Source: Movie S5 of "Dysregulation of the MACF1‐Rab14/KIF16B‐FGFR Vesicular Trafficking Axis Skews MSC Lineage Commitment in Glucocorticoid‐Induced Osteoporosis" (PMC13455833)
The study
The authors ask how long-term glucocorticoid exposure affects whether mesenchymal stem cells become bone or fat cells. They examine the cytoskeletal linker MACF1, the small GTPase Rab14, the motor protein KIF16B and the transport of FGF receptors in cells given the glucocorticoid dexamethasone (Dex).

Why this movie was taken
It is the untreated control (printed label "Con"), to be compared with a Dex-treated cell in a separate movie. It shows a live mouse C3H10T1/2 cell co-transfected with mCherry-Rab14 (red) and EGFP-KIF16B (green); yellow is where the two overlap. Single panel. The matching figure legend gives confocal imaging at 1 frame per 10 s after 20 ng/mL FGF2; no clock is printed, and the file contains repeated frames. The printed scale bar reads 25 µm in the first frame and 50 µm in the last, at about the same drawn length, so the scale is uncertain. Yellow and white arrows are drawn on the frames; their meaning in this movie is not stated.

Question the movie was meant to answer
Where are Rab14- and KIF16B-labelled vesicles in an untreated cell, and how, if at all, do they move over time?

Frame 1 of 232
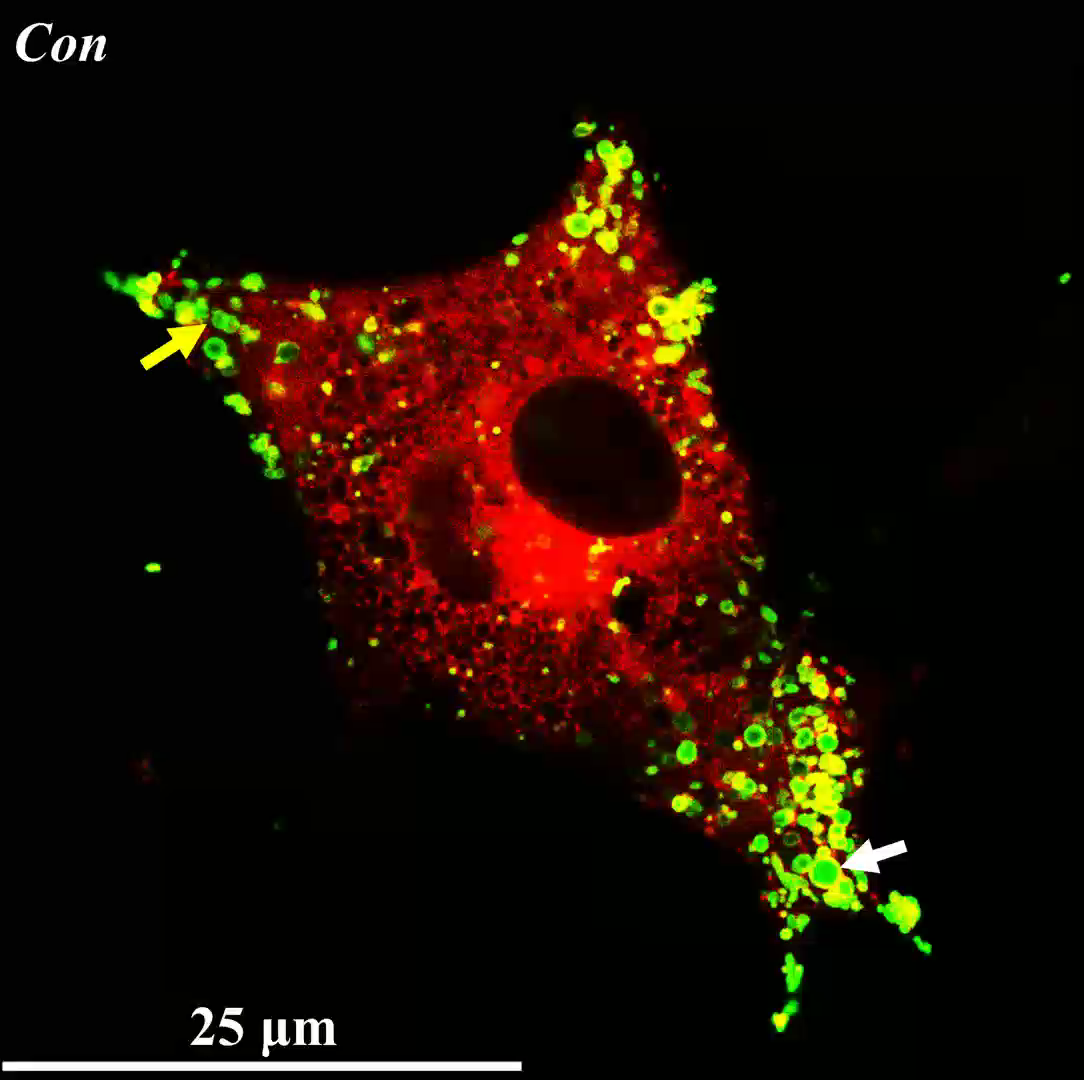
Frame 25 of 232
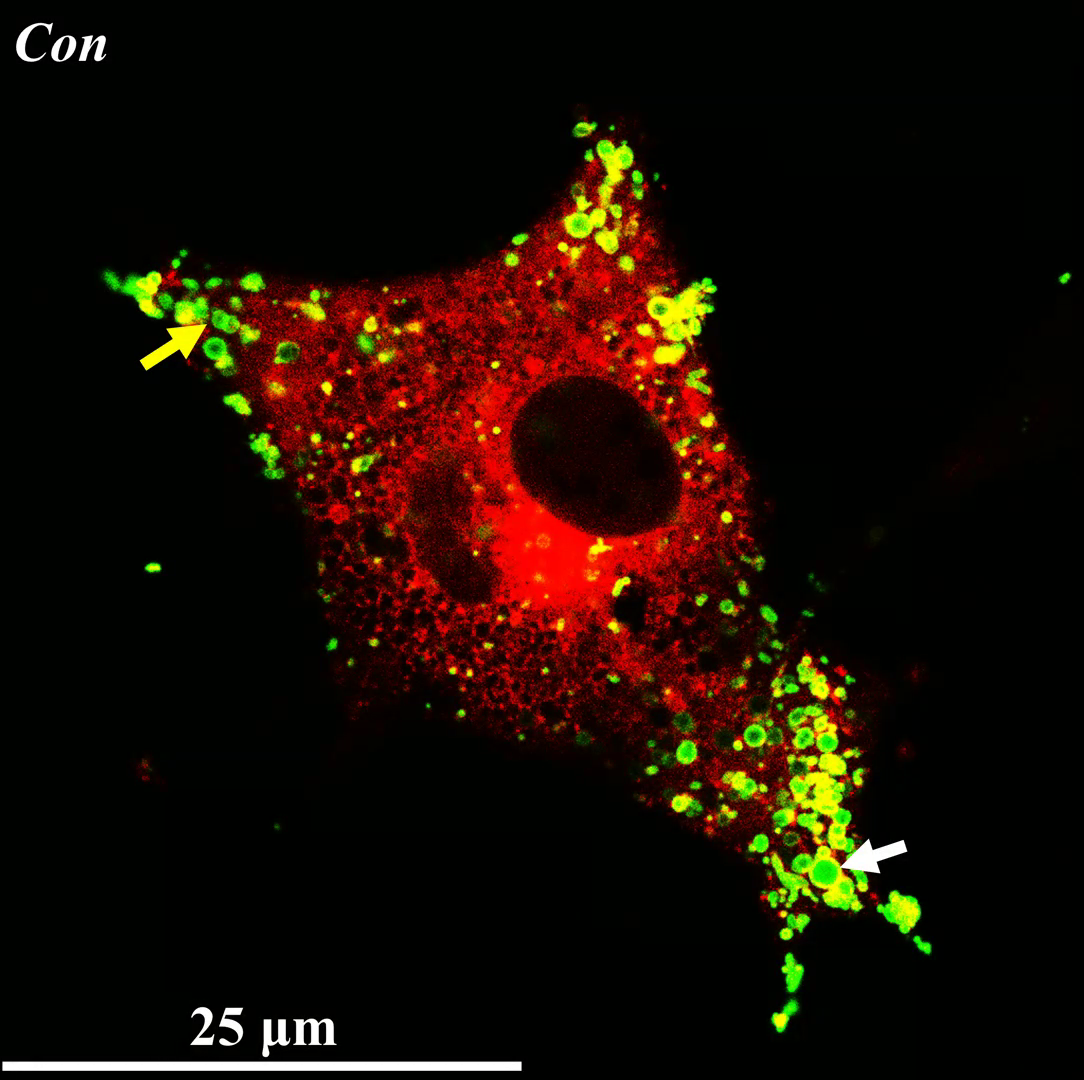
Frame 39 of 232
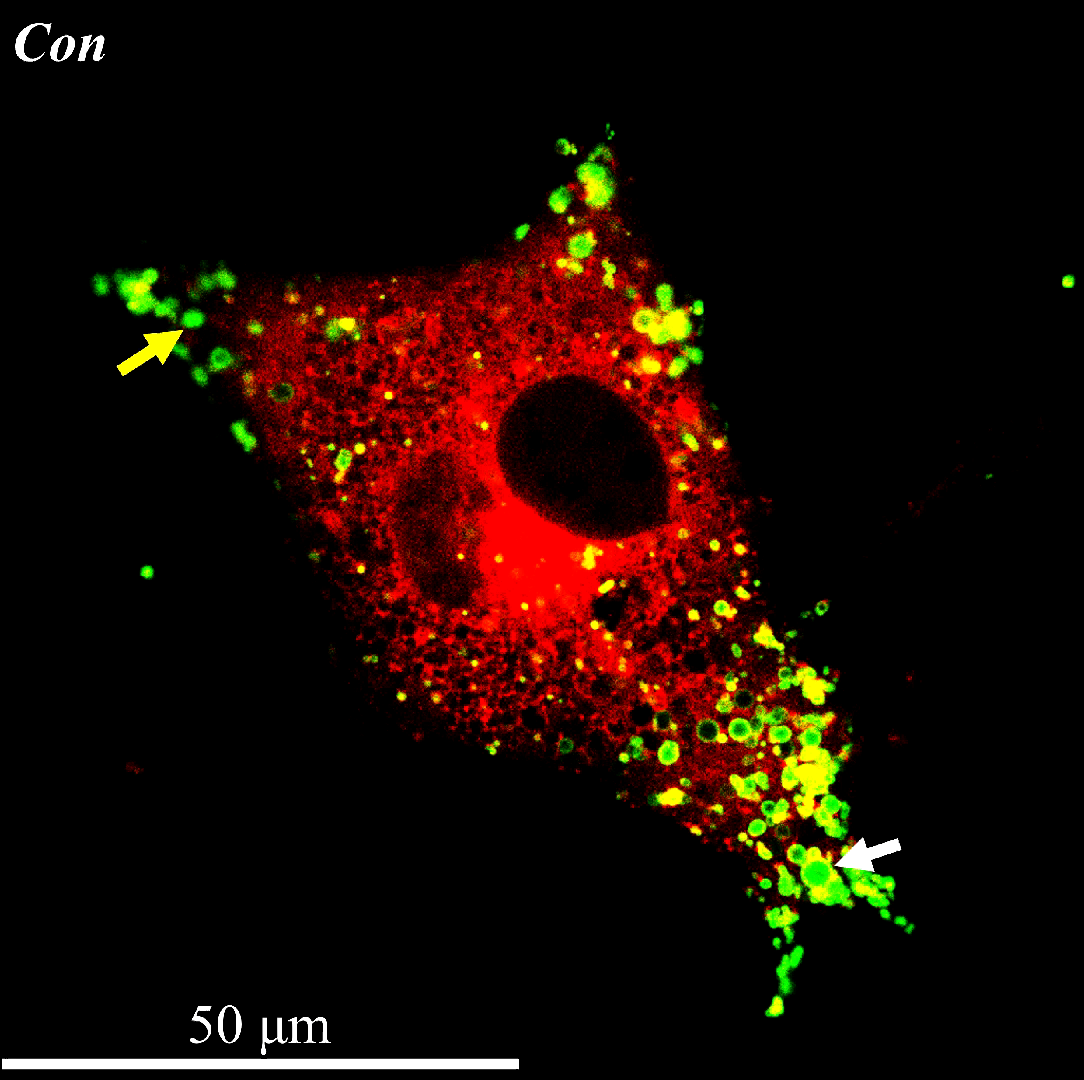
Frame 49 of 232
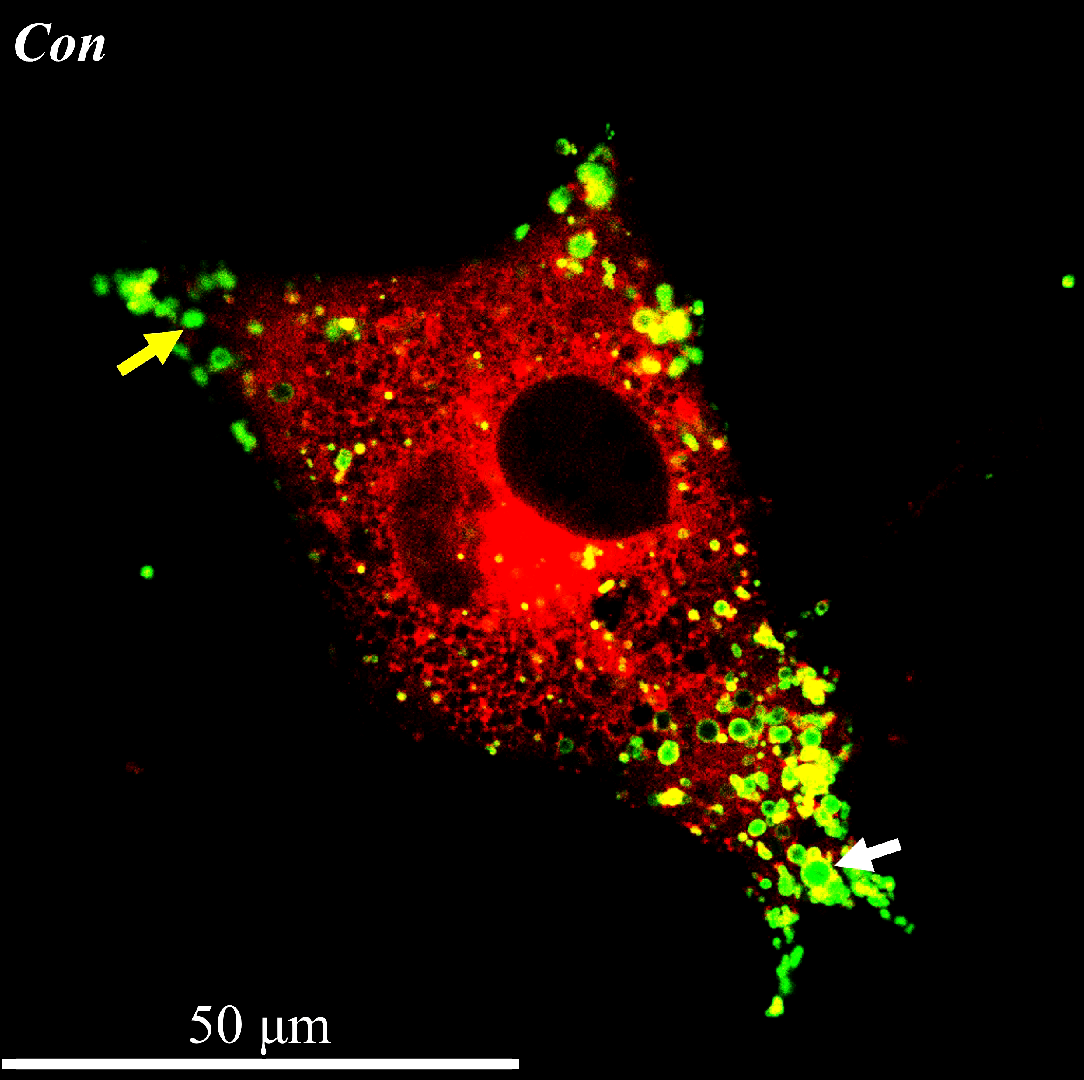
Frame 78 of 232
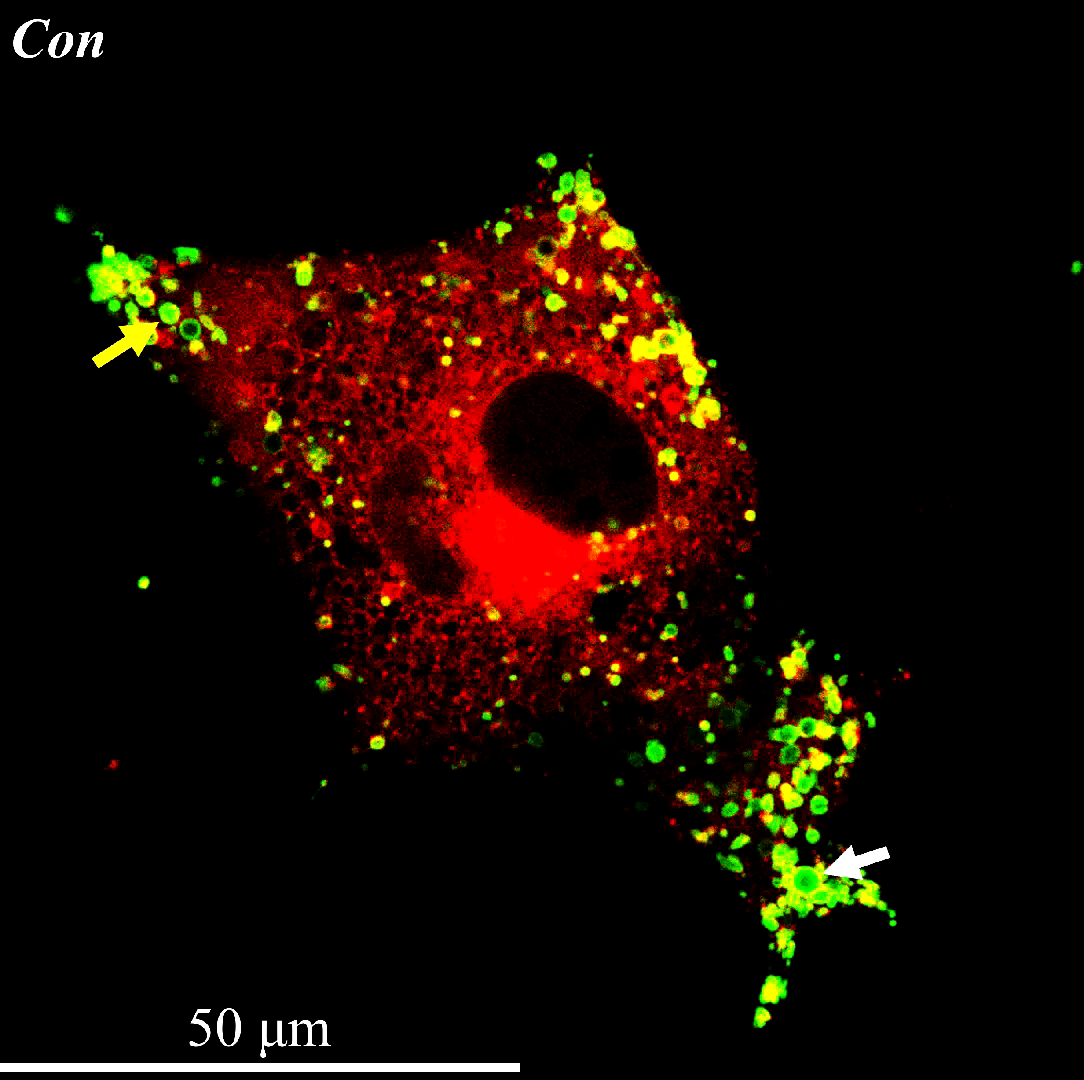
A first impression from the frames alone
Outlying specks move in different directions, so they are not neutral drift markers and may sit on unseen thin processes. Seen: between the first image and frames 91-116 the left fragment shifts slightly left and down, while the far speck on the opposite side shifts slightly right and up, toward the edge of the field. It is no longer visible from frame 117. Over the whole movie the Rab14-only speck moves left and slightly up, so it and the left fragment draw closer together. A pure stage shift would move all of them alike. Inference: some may be endosomes or fragments in very thin processes, retraction fibres or neighbouring cells, and could be pulled or transported. This weakens my use of the left fragment as the reference for outward vesicle movement. Displacements are small and read from contact sheets; slight rotation or rescaling between images could mimic part of them.

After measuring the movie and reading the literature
Specks outside one cell do not move together
In one movie of one labelled mouse stem cell, small fluorescent specks outside the cell shift in different directions, so a single camera or stage drift does not explain them and they are poor fixed landmarks, but what they sit on cannot be seen.

What could not be tested comes first. There is no membrane dye, no bead and no raw stack, so what carries the specks is unknown. The source figures could not be opened. No other movie gives a clean repeat (0 of 5).

A stem cell in culture trails fibres, sheds fragments and often sits among unlabelled neighbours. Can specks outside this cell serve as fixed landmarks? In this one movie of one cell, no: the three named specks, and a fourth I added, do not move as one.

The movie is 14 stills repeated over 232 frames. By frame 110 the left fragment had moved 9 px left and 14 px down, the Rab14-only speck 24 px left and 3 px down (later up), and the far speck 14 px right and 14 px up before reaching the edge of the crop. The two left specks close from 202 to 167 px over the movie. One shift leaves 17 px of error; adding rotation 17; adding uniform scale 12.8; stretch and shear 5-8 px, a weak test with four points. Leaving out the far speck, errors are still about 10 px for two of three specks at frame 110 and 20 px at 162. A synthetic rotation and shift is recovered to 0.04 px.

Several measurements pull the other way. Most of the divergence among the named specks arises at one switch, frames 71 to 84; the other five differ by 0.5-5.5 px. The left fragment and the added speck keep nearly constant spacing. The specks on the left, the added speck and the nucleus share a leftward trend. The stills were labelled by hand, so warping in assembly is possible.

Mobile supports, such as neighbouring cells or thin processes, are my preferred but untested reading. The first image shows a faint streak with puncta on the right, yet none of the three named specks clearly lies on a process. Later background is exactly black where sampled and would hide one. Background deforms locally in 2 of 4 FGFR1 movies but is nearly rigid in the other 2. Loose debris remains a serious rival.

The passages I read do not discuss these specks or drift. Vesicles on retraction fibres are known (opened; a check, abstract). What remains is a caution: an outlying speck here should not be the reference for outward vesicle movement.

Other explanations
1) Loose or weakly attached debris shifting on the dish or on a cell (about 25%). For: no connecting membrane; R changes shape. Against: L and R trend steadily leftward (rho -0.96 each).
2) Image assembly or crop differences: manual cropping, focus change, uneven rescaling (about 20%). For: hand-annotated stills, jittering labels, a first image with different bar label and background, and most divergence to frame 110 at one switch. Against: uniform scaling leaves 12.8 px and affine 5-8 px. The bar is an overlay, so its constant length cannot exclude warping.
3) Pure stage drift or one rigid motion (under 3%): rejected, 17 px residual against 0.5-5.5 px in five of six consecutive switches.
4) Directed transport of endosomes inside processes (a few per cent): no track or connecting fibre seen.
L, R, Q and the nucleus all trend left (nucleus x 597 to 569 by frame 110), so part of the motion may be common drift or cell movement.

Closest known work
Nearest paper opened: PMC9950420 (passages): migrasomes form as swellings on retraction fibres and later detach. Same: micron-size bodies outside a cell. Differs: fibres and tetraspanins shown, other markers.
PMC10494930 (opened, passages): KIF16B on Rab14-positive vesicles in macrophages, stationary and moving. Same markers; differs: vesicles within the cell.
PMC9926842 (not opened, abstract): human bone marrow stromal cells make migrasomes on a network of retraction fibres. Closest in cell type.
PMC11473597 (not opened, abstract): migrasome review.
Left as new: only that outlying Rab14/KIF16B specks in this one control movie move unequally, a caution about landmarks, not a mechanism.

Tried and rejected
Translation, rigid, similarity and affine fits of four specks; fits with F left out; three-speck and consecutive-image rigid fits; synthetic rigid control; bar and label jitter as a crop check; search for a process between L or R and the flank (mean about 2 grey levels in the first image, maximum 9 beside L; zero in the later images sampled). Stage drift and uniform rescaling rejected. Dex speck tracking too weak to count as a repeat. First tile-registration run failed on a function argument and was rerun. Speeds not computed: time base and scale uncertain.

